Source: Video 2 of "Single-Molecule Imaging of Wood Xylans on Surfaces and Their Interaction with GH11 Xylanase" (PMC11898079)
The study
The authors use high-speed atomic force microscopy (HS-AFM) to image xylan, a plant cell wall polysaccharide, extracted from birchwood and beechwood. They compare two surfaces, negatively charged mica and weakly cationic APTES-treated mica, and test the effect of an endoxylanase.

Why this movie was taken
It is part of the basic description of xylan on bare mica, here beechwood xylan (BEX); no enzyme is listed for this movie. Xylan dissolved in DMSO was left on mica for 10 min, rinsed, and imaged in tapping mode under 100 mM sodium phosphate buffer, pH 6. There are no cells and no fluorescence: colour is height, from black (0 nm) to white (a little under 3 nm) on the bar at right. Single panel, about 200 × 200 nm, axes in nm. The printed clock runs from 0 s to 42 s, and many file frames are repeats (about 43 distinct images).

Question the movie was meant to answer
How does beechwood xylan lie on mica in liquid, and does its shape or position change over time?

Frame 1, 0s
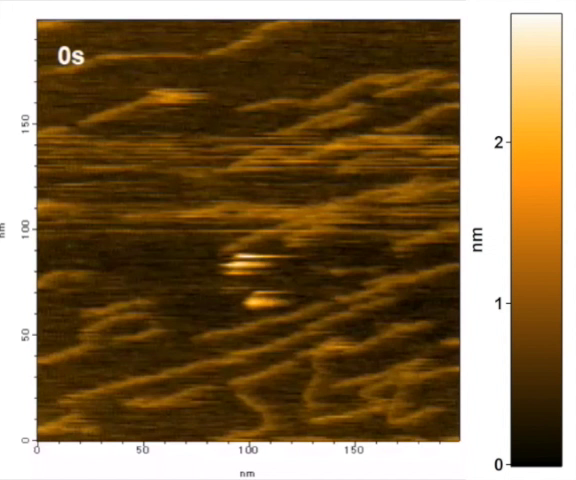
Xylan, the main hemicellulose of hardwood walls, is a β-1,4-linked xylose chain bearing scattered 4-O-methylglucuronic acid groups. In wood it binds cellulose and associates with lignin; here beechwood chains lie alone on mica, with no enzyme listed. At pH 6 the uronic acids should be mostly ionized, and mica is negative too. Adsorption must therefore overcome repulsion, probably through hydrogen bonding, van der Waals contacts and screening or bridging by buffer cations. The experiment asks whether that hold fixes the chains or lets them move.

At the start, the xylan is already adsorbed and largely extended rather than balled up. Thin strands stand roughly half a nanometre above the mica, compatible with single chains or very thin associations lying flat. Many share one oblique direction, perhaps set by the mica lattice, rinsing flow or the scanning tip; one frame cannot separate these. Others bend sharply, loop or cross, so the backbone is flexible. The longest continuous line spans nearly 200 nm, about 400 residues at 0.5 nm each, probably more than one chain joined or overlapping. A few compact spots above 2 nm are probably coiled or aggregated xylan. Streaks across the middle could mean loosely held segments, but unstable tip tracking would look similar. Motion needs later frames.

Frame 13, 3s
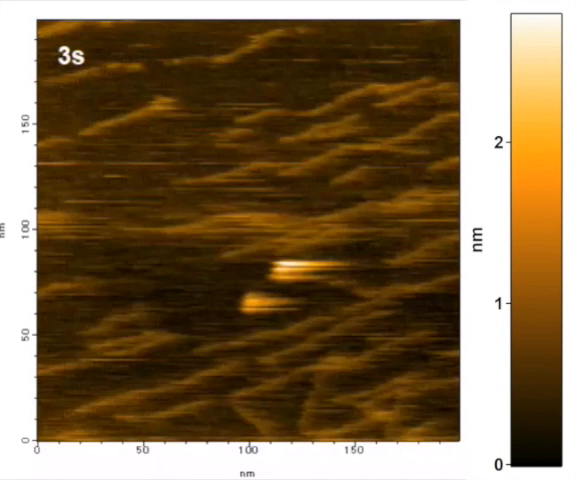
Two populations now separate by mobility. The extended xylan chains hold their places and kinks, including the sharply bent ones, and their shared shift of about 5 nm is mostly stage drift. Many contacts along each flat backbone probably add up to firm adsorption, although each is weak.

The two compact particles, which I will call coils, are held more loosely. The upper one appears as offset stripes at 1 s, so it was probably moving between scan lines. At 2 s only one tall patch is resolved, beside or over the lower particle's site, and by 3 s two are separate again, one about 25 nm from the earlier upper position. The likeliest reading is that a coil with few surface contacts hops, briefly meets its neighbour and leaves without fusing. Tip pushing could cause the same motion. Height does not report composition: in this study's movie of beechwood xylan with xylanase, particles of similar footprint hop in a similar way, so a stray globular particle is not excluded.

The streaks wander, then fade to reveal distinct strands, favouring unstable tip tracking over locally loose chains.

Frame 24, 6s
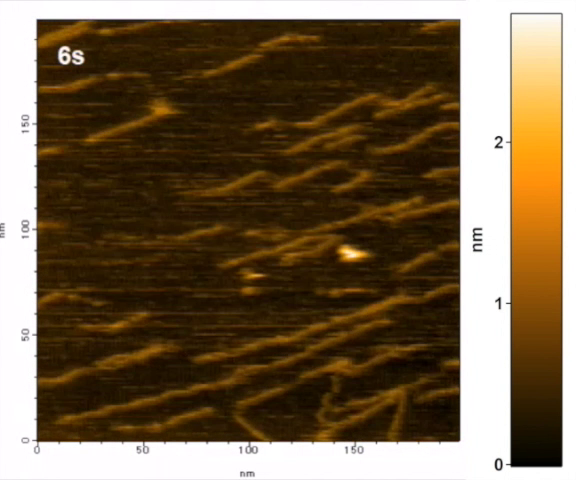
Some flat xylan is now rearranging too, so my earlier statement that the sharply bent chains hold their places was too broad. Among the bent strands near the lower edge, the steep segment is fairly straight through 5 s, then turns wavy and partly looped by 6 s, while its neighbour opens from a small hook into a wide peak. The obliquely aligned chains keep their outlines apart from shared drift. The steep segments lie roughly 60° and 120° from the common oblique direction, the spacing expected for a hexagonal mica lattice, which is known to orient amyloid fibrils along three such axes [PMC11476711]. Even so, these segments are probably held by fewer or less favourable contacts, so stretches can lift and resettle while the rest stays anchored. They also lie across the fast scan lines if those run horizontally, so sideways tip pushing could contribute.

The taller coil barely moves until 4 s, then jumps about 40 nm. At 5 s it is broken into stripes, probably caught moving mid-scan, and at 6 s it is compact beside a chain end. That stop-and-go pattern fits transient adhesion, but capture by the chain is unproven. The lower coil shifts much less.

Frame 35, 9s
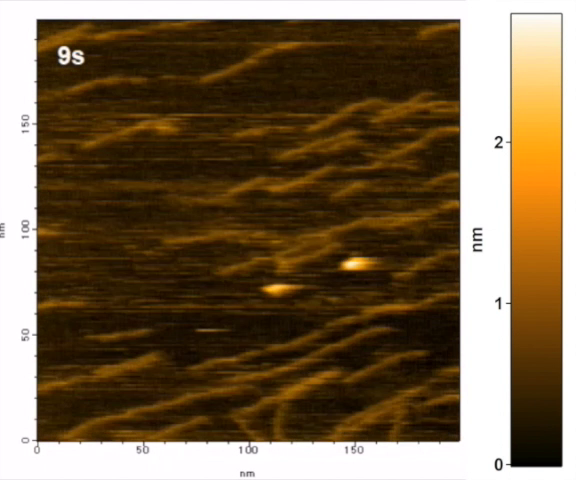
One bent xylan is now moving as a loosely bound unit rather than just flexing in place. Its wavy steep arm straightens by 7 s, about 15 nm to the side, and by 9 s forms a smooth arc farther the same way. The bend travels with it along the oblique direction in which most chains lie. From 8 s, a gap separates the oblique arm from the strand that seemed to continue it. With no enzyme listed, this is more likely two overlapping chains sliding apart than a cut. Sliding along a favoured surface direction would keep many contacts while a few break and reform, although tip pushing could help.

The taller coil leaves the chain end by 7 s, is striped mid-move, then returns by 9 s to nearly the same site after allowing for drift. Lasting capture now looks unlikely; weak, reversible adhesion fits better. The lower particle shifts about 10 nm and becomes distinctly taller by 8 s, perhaps by recoiling or meeting another coil. Most oblique chains only drift.

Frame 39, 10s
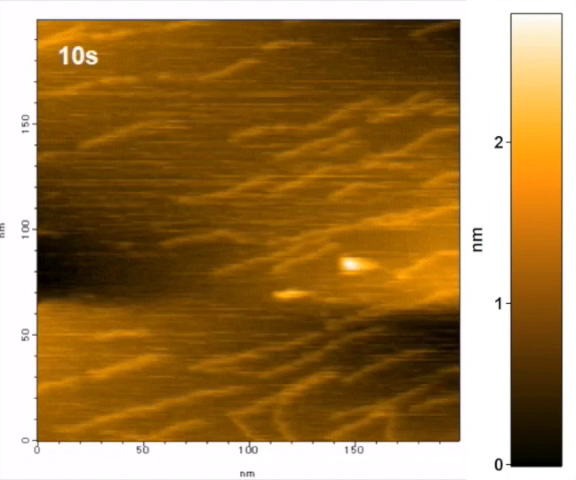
The xylan network mostly holds its arrangement over this second. The broad rise and fall in background height is not a new polymer layer: the same chains run through it without moving, and its abrupt edge along the scan lines points to a tip-height or levelling error. Absolute heights are therefore unreliable here, and only position and shape can be compared.

The strongly held oblique chains stay in place, while off-axis segments keep adjusting. Near the lower edge, the steep arm bends more and curves smoothly into the oblique strand, and its neighbour to the right meets a strand lower than before. Both changes fit local sliding of loosely attached stretches. A long chain near the top now appears as two offset pieces, perhaps overlapping chains slipping apart, although a tracking error could also split it.

The taller coil stays put, while the lower one shifts about 5–8 nm, so adhesion still pauses and releases the coils independently.

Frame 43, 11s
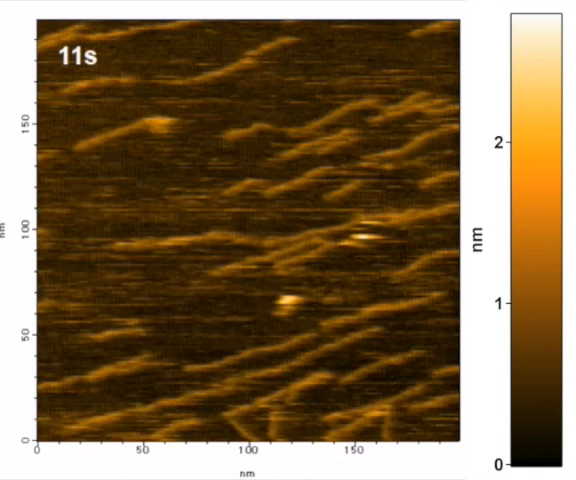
The extended xylan keeps its arrangement. As the background levels out, the same oblique chains reappear in place, confirming that the height swell was instrumental. The long upper chain is whole again where it looked split at 10 s, so that split was more likely a tracking error. Farther back along it, however, a gap of about 10–15 nm is open, while the pieces on both sides keep their places. A loosely held end or middle stretch lifting from the surface would explain this better than whole chains slipping apart.

Local rearrangement goes on. Near the lower edge, the steep arm loses its smooth curve and stands nearly straight, meeting the oblique strand at an abrupt junction. This fits a loosely held segment resettling across a separate, firmly adsorbed chain.

The taller coil has moved about 10–20 nm toward an oblique chain and is cut into offset stripes, probably caught hopping between scan lines; the lower coil shifts only a few nanometres. The chain in the upper left again carries a raised end, about 1 nm high against 0.6 nm along its body, as it did at 0 and 6 s. A coiled, fluctuating chain end is probable, though a mobile coil that docks there repeatedly would look similar.

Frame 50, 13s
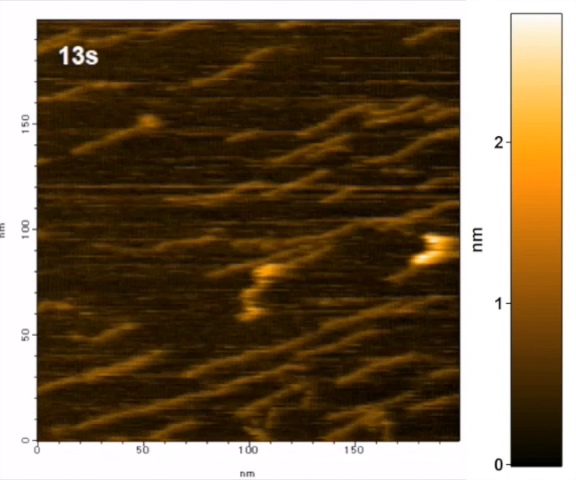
The compact particles are now changing shape as well as place. The lower coil is still compact at 12 s, but by 13 s a curved body about 25 nm long stands there, its upper end touching a short oblique chain. It stays well above the flat chains, so if it is xylan it has probably loosened without lying down fully. A coil moving during the scan, or one pulling up the neighbouring chain end, could look similar.

The taller coil moves about 20 nm each second, reaches the next oblique chain and broadens into two lobes, probably partly opening or still moving. Contact with chains may favour unfolding, but tip drag could also stretch either coil.

The upper-left raised end thins at 12 s and is a compact knob at 13 s, favouring an attached, fluctuating end over a passing coil. Near the lower edge, the steep arms curve, then become irregular, fitting weak adsorption. The gap in the long upper chain stays open and widens to about 25 nm, although the flanking pieces keep their places. Loss of a loosely held stretch from view fits this better than two anchored chains moving apart.

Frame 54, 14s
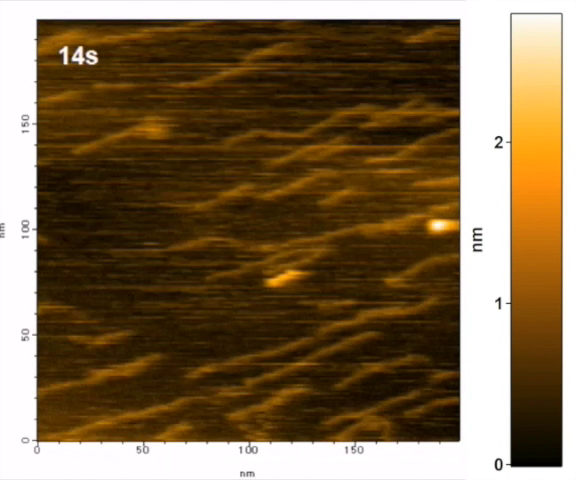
The two compact xylans are shorter again, so neither has spread onto the mica as a flat chain. The lower one changes from a curved body to a patch roughly 20 nm long, beside the short oblique chain and roughly parallel to it. It may have loosened and recoiled, but my unfolding explanation at 13 s is weakened: a coil moving between scan lines would also look drawn out for just one image. The taller coil goes from two lobes to one spot about 10 nm away, against the long oblique chain. The flat chain it had covered is exposed and still in place, so the coil apparently rode over it without dislodging it.

The upper-left chain stays anchored while its raised end spreads from a knob into a blurred patch, supporting a fluctuating attached end. Near the lower edge, the irregular steep segment fades, leaving its oblique neighbour distinct. The upper gap is faintly bridged, but along a scan line and with the background swell back, so continuity remains unresolved.

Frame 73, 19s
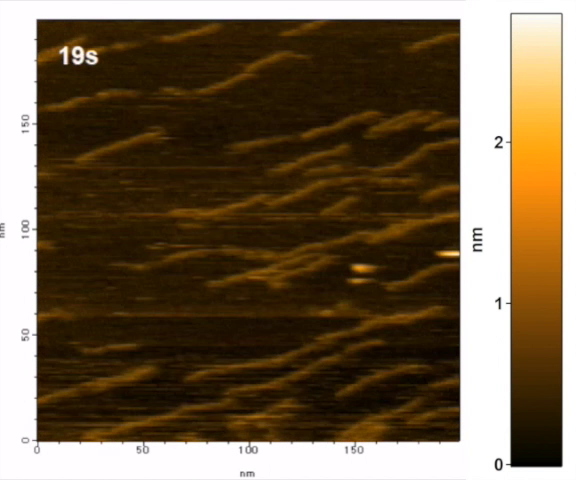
The mobile particle travels on while the flat xylan beneath it stays put. The taller coil is gone from 15 to 17 s, having probably crossed the field edge or desorbed. The lower coil advances unevenly along the common oblique direction, about 4 nm in one second and 15 nm or more in others, alternating between compact (15 and 17 s) and drawn out (16 s). At 17 s it touches a chain junction, then gives way to a staggered body about 35 nm long beside the long chain at 18 s. By 19 s only two short stripes remain, about 20 nm back, with another bright stripe at the field edge. These could be one coil hopping mid-scan, or the taller coil could be returning. This repeated recompaction favours scan-smeared hopping over unfolding, and neighbouring chains may guide it.

The upper-left knob persists to 17 s, then fades, leaving a nearly flat end: it probably relaxed onto mica, though loss of a bound coil remains possible. Right of centre, short strands join into a longer line by 17 s that persists, suggesting loose segments settled. The gap in the long upper chain is thinly bridged at 15 and 17 s but open again by 19 s, while its flanks do not move. A loose stretch that repeatedly settles and lifts is likelier than two chains sliding.

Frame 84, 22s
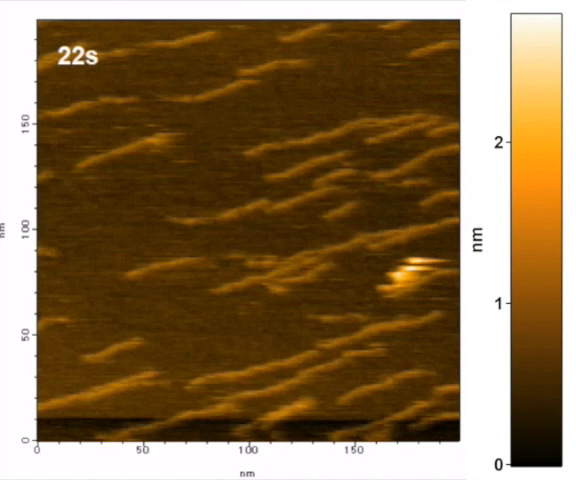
The two mobile xylan coils are back in contact, and neither was lost for good if the newcomer is the earlier taller coil, though another could have arrived. At 20 s a compact coil and a striped body entering at the field edge are resolved together, so the 19 s stripes were not one hopping coil. By 21 s the newcomer has moved roughly 15 nm inward while the lower coil shifts about 10 nm to a flat chain's end; at 22 s they form one staggered body there. Weak coil–coil and coil–chain contacts could hold them, but overlap during scanning could mimic joining.

Several flat chains appear to change partners. The line right of centre that I thought had settled separates into pieces by 22 s, while strands above it join; a gap also opens before the middle junction. Without listed enzyme, short chains sliding along the common direction are likelier than cutting, though tip tracking could contribute. The upper-left end blurs and thickens again, so its flattening was reversible.

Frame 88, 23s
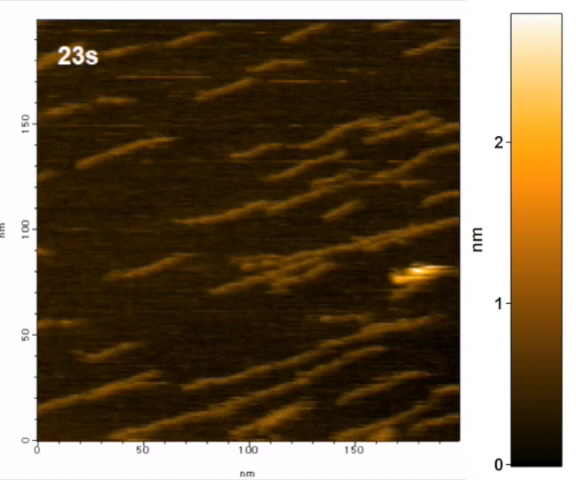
One short xylan chain slides along the common direction, while loose ends make apparent long strands come apart and re-form within a second. The isolated strand left of the middle junction moves about 8 nm along its own axis while nearby chains hold, too selective for stage drift. In the upper right, a piece that continued a long strand now lies apart, about 5 nm farther along. Conversely, a break just before the middle junction closes and the line right of centre rejoins. This reversibility argues against cutting and fits separate chains meeting end to end or overlapping. The gap in the long upper chain widens to about 30 nm only because a stretch between its two pieces is missing; the outer parts of both pieces have not moved. Streaks along scan lines there leave tracking error possible.

The coils' staggered body becomes a narrower one, roughly 20–30 nm long, partly exposing the flat chain end beneath. They may have packed together, or one may have left; one image cannot say. The upper-left end is thin and flat again, supporting an attached end that lifts and settles repeatedly. The lower background again reflects height levelling, not lost polymer.

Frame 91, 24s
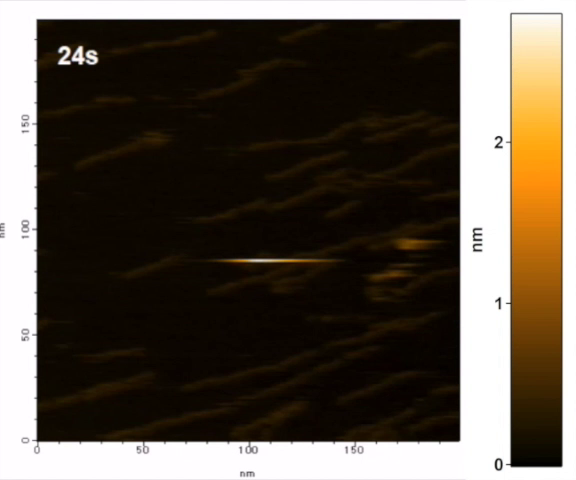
The two mobile coils probably part again, so their staggered body was a brief contact rather than a stable aggregate. One compact patch now lies about 15 nm away against the long oblique chain, while a striped, partly looped remainder stays near the flat chain's end, with faint stripes between. Weak contacts seem to release within a second, though one coil caught hopping mid-scan could also look double. The chain beside them is exposed and still adsorbed.

The flat xylan has not desorbed: chains keep their paths, and the overall dimming accompanies a single-line height spike, so it is probably a height-scaling artefact. That spike, confined to one scan line, fits a tip disturbance, perhaps from loose polymer touching the tip.

The gap in the long upper chain stays open, about 30 nm wide, between two pieces that hold their places. Below it, a short strand reaches its neighbour after moving about 8 nm, supporting reversible end contacts. The upper-left end thickens again, so it is still lifting and settling.

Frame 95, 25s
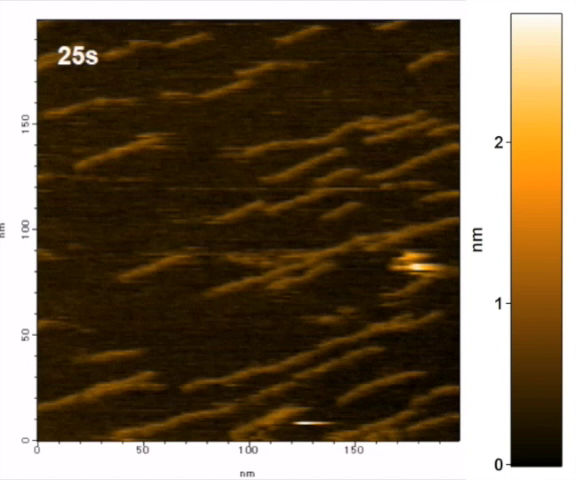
The raised xylan is a single two-lobed body again, lying between the patch and the looped remainder seen at 24 s. Either two coils have met again, or one coil was scanned twice as it hopped, so the separation I called probable is now less secure. Beneath it, the flat chain's end is exposed where the remainder lay and remains adsorbed.

Flat chains keep their courses at normal contrast, confirming that the dimming was a scaling artefact. Where the single-line spike stood, a faint, irregular strip now lies beside the middle junction. This fits loosely held xylan brushed by the tip, but leftover tracking error could look similar.

Some end contacts have shifted. Above the centre-left, two strands that appeared continuous now overlap side by side with a small offset, and the line before the middle junction splits into stepped pieces. Separate chains sliding along their shared direction remains likelier than cutting, although sharper contrast may also reveal joints that were already there.

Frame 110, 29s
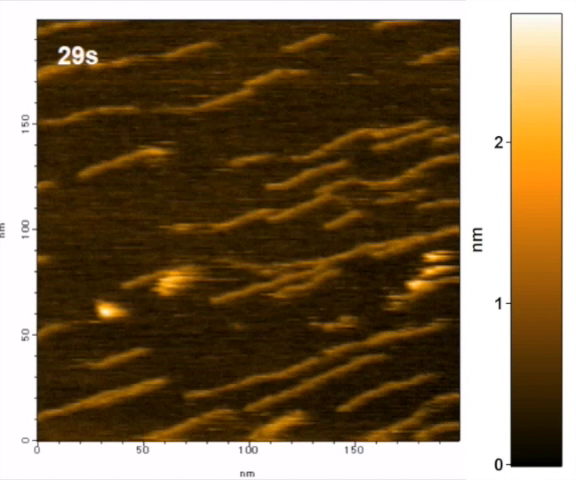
Two more compact particles have joined the mobile population. One appears at 26 s beside the isolated left strand, and a second is about 30 nm away at 27 s, both on formerly bare mica. Raised material persists near the right edge, so these are probably new coils. They could have landed from solution or crossed the nearby field edge, only about 25 nm away and within reach of one hop. However, a scan-wide spike just below the first at 26 s leaves shedding from the tip possible, and one coil could have split. The left newcomer stays within about 10 nm, while the other moves roughly 25 nm to a chain end by 28 s, then turns back onto the isolated strand. Such a reversal fits brief adhesion better than steady one-way dragging.

The right-hand raised material goes from two pieces to one compact body to three stripes, so its coil number remains unresolved.

Flat xylan chains endure while their end contacts change: a line right of centre joins as a strand above it separates. The faint strip beside the middle junction becomes a defined strand, supporting loose xylan that settled rather than tracking error alone.

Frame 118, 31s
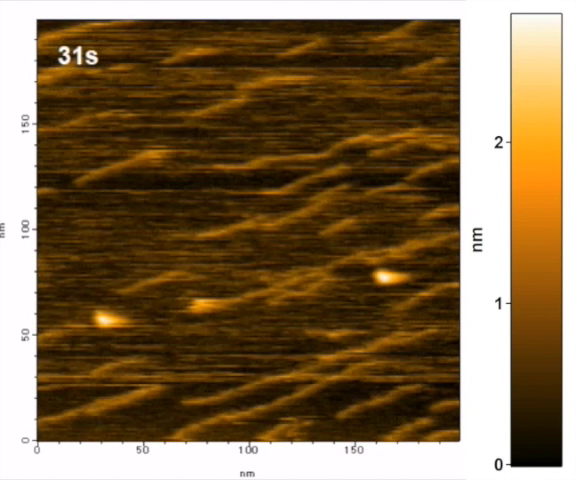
One coil now accounts for all the raised material on the right: the three stripes at 29 s give way to a bracket-shaped trace with a single-line spike at 30 s, then one rounded body about 10–20 nm inward at 31 s. A single coil hopping between scan lines is the simplest reading, although a second could have left past the field edge. The flat xylan chain it had covered is exposed and still adsorbed.

The left coil shifts by little more than drift. Its neighbour drops off the isolated strand by 30 s, moving about 12 nm, then travels about 14 nm to the end of another flat chain and elongates there. The coils therefore release independently, and chain ends again look like stopping points, perhaps by chance.

At 30 s the isolated strand seems to reach the chain toward the junction; by 31 s it looks separate. Near the lower edge, two strands seem to join into one line. Reversible contact between loose ends would fit both, but the 31 s scan-line noise makes fine joins and gaps unreliable.

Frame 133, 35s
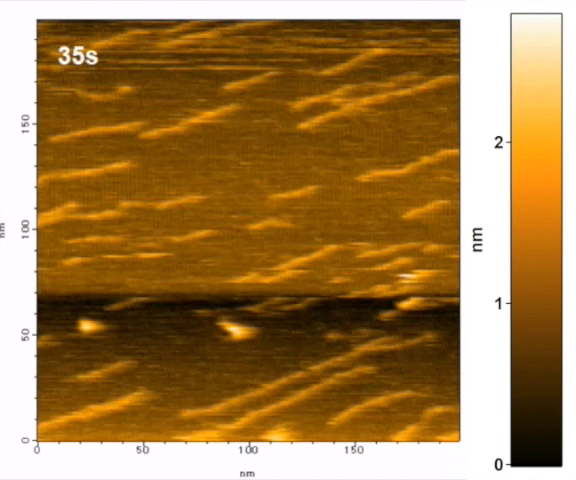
The flat xylan has not rearranged: the imaged area jumps partway through the scan. Below one abrupt scan line the familiar chains and the two left coils keep their places. Above it lie strands of the former upper network, moved toward the lower edge by about 55 nm just above the break and nearly 70 nm farther up. The growing displacement fits a scanner still settling. The clustered oblique strands and parts of the long upper chain reappear in the same order, so chains swept aside or desorbed would be a poor explanation. Nearest the top is surface not imaged before, and its xylan shares the oblique direction, so the alignment continues beyond the first field. The isolated strand is simply cut off by the jump.

The coils still move independently. The left one only drifts. Its neighbour leaves the chain end by 32 s, appears as stripes about 15 nm away, then stays there, leaving the chain in place. The right-hand coil rests until 32 s, is drawn out along a flat chain at 33 s and shortens by 34 s, when other raised material enters at the edge. The upper-left end looks flatter at 32 s and thickens again by 33–34 s, supporting reversible lifting.

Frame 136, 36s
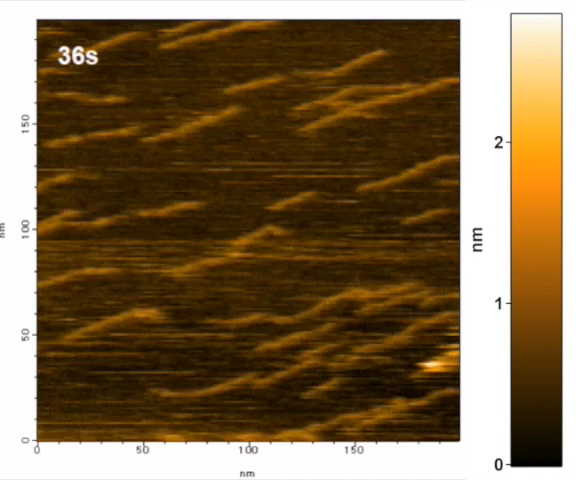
The flat xylan is the same network seen through a window shifted by about 73 nm, so the abrupt change at 35 s was a jump of the scan area. The former upper half now fills the lower half: the chain with the raised end, the long gapped upper chain and the clustered strands beside them reappear with the same bends, mostly within a few nanometres. The chains therefore stayed adsorbed throughout. Strands just above the earlier break looked displaced because they were scanned while the position was settling. The two left coils lay in the part now outside the window, so they left view rather than desorbed. The upper half shows adjoining surface, where the xylan shares the oblique direction; this extends the alignment by tens of nanometres but is not an independent field.

In that newly exposed part most chains hold, but a hooked strand near the upper left lies straighter and the strand along the left edge looks shorter, which fits loose ends adjusting. Streaky noise could hide the missing part. Striped raised material at the right edge lies about 10 nm from where such material entered at 34 s, once the jump is allowed for, so it is probably the same mobile coil.

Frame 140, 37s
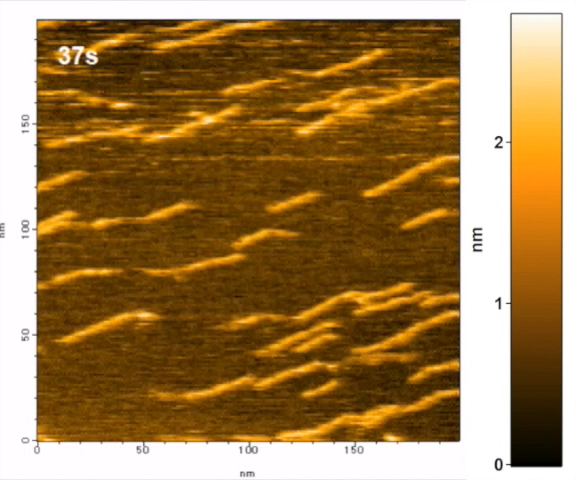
The flat xylan stays adsorbed through the shifted view, with most strands reappearing with the same bends and ends; the general brightening is probably height scaling.

Near the centre, the two staggered pieces belong to the long upper chain, whose stepped joint was there before the jump. The nearer piece now reaches about 10–15 nm farther toward its left-hand neighbour than at 34 s, narrowing the old gap, while the neighbour's end stays in place. This fits a loose end laid back onto mica better than a whole chain sliding or being cut, although streaks hid this region at 36 s. Among the crowded lower-right strands, a short piece now lies closer alongside a longer one, about 5 nm from its place at 34 s after allowing for the jump, so it has stepped sideways while its neighbours held.

The raised coil at the right edge is gone, and a flat strand about 20 nm long lies there. The same strand was visible at 34 s before the window moved, so the coil hopped away and re-exposed an adsorbed chain rather than spreading flat onto mica.

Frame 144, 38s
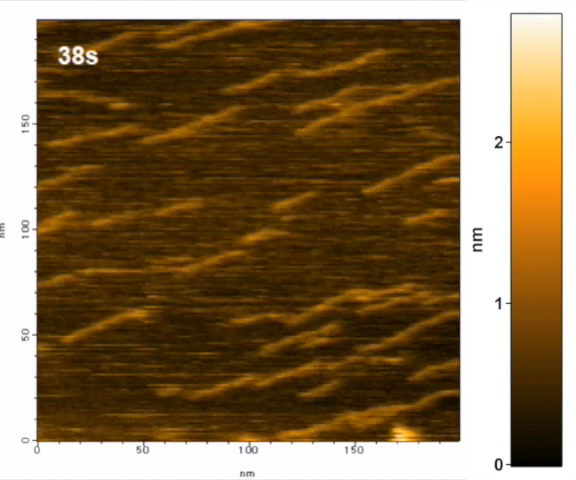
Most flat xylan stays adsorbed along the same courses, while end contacts between short chains keep changing. In the upper middle, one strand's right end swings about 5 nm to meet its neighbour. At mid-left, the gap in the long upper chain nearly closes as the left piece reaches about 10 nm farther, with a step appearing farther back along it. Toward the lower edge, the end of a curved chain becomes a separate short piece. This fits loose ends settling, lifting and pivoting on mica while the rest of each chain stays anchored, although streaky noise makes the faintest joins and gaps unreliable. The short piece beside a longer strand at lower right is blurred again, so its sideways step cannot be followed further here.

A raised patch at the lower edge extends about 5 nm farther into view, where only its tip showed before. Once the window shift is allowed for, it lies where the right-hand coil lay at 34 s, so it is probably that coil and has travelled little. The flat strand re-exposed at the right edge persists.

